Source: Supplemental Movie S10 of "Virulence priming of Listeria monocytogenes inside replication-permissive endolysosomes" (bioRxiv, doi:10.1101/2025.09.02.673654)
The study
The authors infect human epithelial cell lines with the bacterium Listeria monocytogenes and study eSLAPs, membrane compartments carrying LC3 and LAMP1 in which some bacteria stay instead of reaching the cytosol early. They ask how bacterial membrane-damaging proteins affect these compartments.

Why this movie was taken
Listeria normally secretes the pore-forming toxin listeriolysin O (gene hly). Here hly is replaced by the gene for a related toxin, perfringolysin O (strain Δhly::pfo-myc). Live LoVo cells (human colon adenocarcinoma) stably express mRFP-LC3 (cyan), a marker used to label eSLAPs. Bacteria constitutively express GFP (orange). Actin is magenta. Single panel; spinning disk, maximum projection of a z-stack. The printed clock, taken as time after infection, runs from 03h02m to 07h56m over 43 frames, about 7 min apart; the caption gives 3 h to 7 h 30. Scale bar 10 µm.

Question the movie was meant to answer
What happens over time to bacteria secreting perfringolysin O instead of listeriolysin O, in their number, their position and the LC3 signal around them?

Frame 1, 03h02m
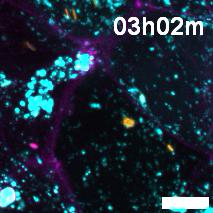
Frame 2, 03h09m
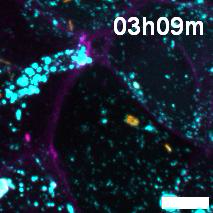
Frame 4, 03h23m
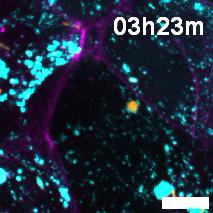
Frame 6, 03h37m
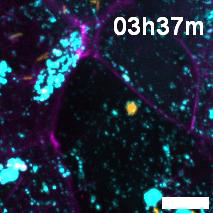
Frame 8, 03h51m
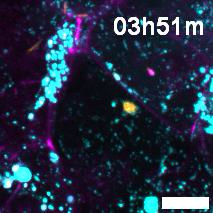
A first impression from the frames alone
Plump actin-rich, bacterium-sized bodies mostly lack GFP and tails. Seen: such bodies exist at 03h02m, become numerous after 06h11m and decline by the end. They look shorter and plumper than GFP rods. Some touch a GFP rod at one end, but actin and GFP rarely coincide along a whole body. This differs from the freed remnant, where thin rods carry GFP and weaker actin together. Known: live cytosolic Listeria should keep constitutive GFP under an actin shell. Inference: they may be bacteria that lost GFP or the GFP construct, damaged bacteria taking up the actin probe, actin-coated vesicles, or bacteria in membrane protrusions. If they are dead bacteria still holding actin, the GFP count underestimates cytosolic bacteria.

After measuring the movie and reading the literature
Actin blobs may hide dim bacteria in merges
Bright actin blobs that seem to contain no bacterial GFP mostly show traces of an ordinary dim GFP signal hidden by saturated magenta in the merged picture, so they do not show that Listeria died or lost GFP, and similar blobs appear with normal Listeria.

The decisive test, the raw GFP channel of the late bodies, could not be run: the paper prints single-channel GFP only up to 05h22m for this strain. What follows for the late wave rests on colour residuals in a compressed merge.

The bodies are real. They number 0-4 per frame until 05h36m, reach a peak of 16 at 07h00m and fall to five at the end (210 detections, many of them repeats). Their bright cores measure about 1.5 by 1.0 um and show no obvious long tails.

Their apparent lack of GFP is not established. Actin saturates red and blue, and free bacteria are dim, so a normal rod beneath actin would still look magenta. In simulated compressed images, actin alone gives luma 106-112; actin over a normal dim rod gives 132-140. Of 145 late detections, 48 were away from LC3; their median is 134, and about 43 of 48 reach at least 122. In the one S10 body with a published split channel, a dim GFP rod is present (1 of 1). In the hla strain, about three of four bodies at 07h30m have a GFP match by eye.

Several measurements weaken this. Real actin controls are greener than simulated ones: saturated luma is 127 in S10 and 118 in S11, against 136 in the S10 bodies, leaving an excess smaller than a full dim rod. About a quarter of detections have no red excess, and S11 bodies barely differ from large actin in red-blue balance. Rod proximity gave no support. Actin puncta without bacterial label do occur, in dying T84 cells (S6) and once in S14.

The bodies are not specific to perfringolysin O: similar ones appear with wild-type bacteria and the hla strain. In Huh-7 cells a rod lies along the flank in 12 of 12 of the largest detections, though eight seem to be one body over time. This is seen; it suggests why actin and rod rarely overlap along a whole body.

My reading is that most bodies are ordinary Listeria with actin clouds or shells and masked GFP (about 70%). The cause of the actin, viability, and whether the bodies lie in protrusions are untested. Actin clouds and spreading shells are established, and the source reports actin recruitment after escape without describing these bodies. Plasmid loss is unlikely because the reporter is integrated. A minority lacking GFP remains possible. What is left is a caution: count bacteria in the single GFP channel, not in the merge.

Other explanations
1) Actin bodies without bacteria (vesicles, patches, detached clouds), about 15% as the main account. For: saturated compact actin in S6 has luma 105, that is, no other label, and S14 shows a persistent actin-only spot at the lower edge from 06h07m. Against: S10 bodies are greener, and R-B is mostly positive, opposite to LC3. 2) Dead or GFP-negative bacteria, about 7%. For: a minority without red excess. Against: colour residuals; reporter integrated at tRNA-Arg, making plasmid loss unlikely. Viability untested. 3) Bacteria in protrusions or spreading vacuoles: compatible with the main account; no membrane marker, untested. 4) Displacement between channels acquired in sequence: could contribute; acquisition order not given in the passage read. A rod staying on the flank in S2 argues against it as sole cause. 5) Dye uptake by damaged bacteria, a few per cent: needs a probe-only control, untested.

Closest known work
Nearest: PMC8593688 (passages opened): names actin clouds, comet tails and protrusions, and describes an F-actin shell at Listeria spreading invaginations; same kind of structure, other cells (HeLa, Jeg-3), not a GFP-masking question. Source preprint (opened): actin recruited by Lm after escape, same dye and host line. PMC12421892 (passages opened): spreading protrusions and vacuoles over about 47-73 min, membrane markers. PMC7580998 (passages opened): eSLAPs in LoVo with SiR-actin; no such bodies in the passages read. PMC5708623 (abstract only, not opened): actin-negative LisCVs after days. Left as new: only the caution that this merge hides GFP under actin.

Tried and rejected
Rod proximity: S10 3% within 2 px (random 2.6%), 12% within 5 px (5.2%); S9 7% v 13.8% and 27% v 24%; S11 2% v 5% and 12% v 10%. It gives no support for a link to separate rods, but the rod mask excludes magenta pixels and cannot find a rod under actin. Linear unmixing inside bodies rejected because R and B clip. S9 has no clean actin-only control (large-actin saturated luma 137, bodies 152). S6 serves as a colour control only, from a different cell and reporter.

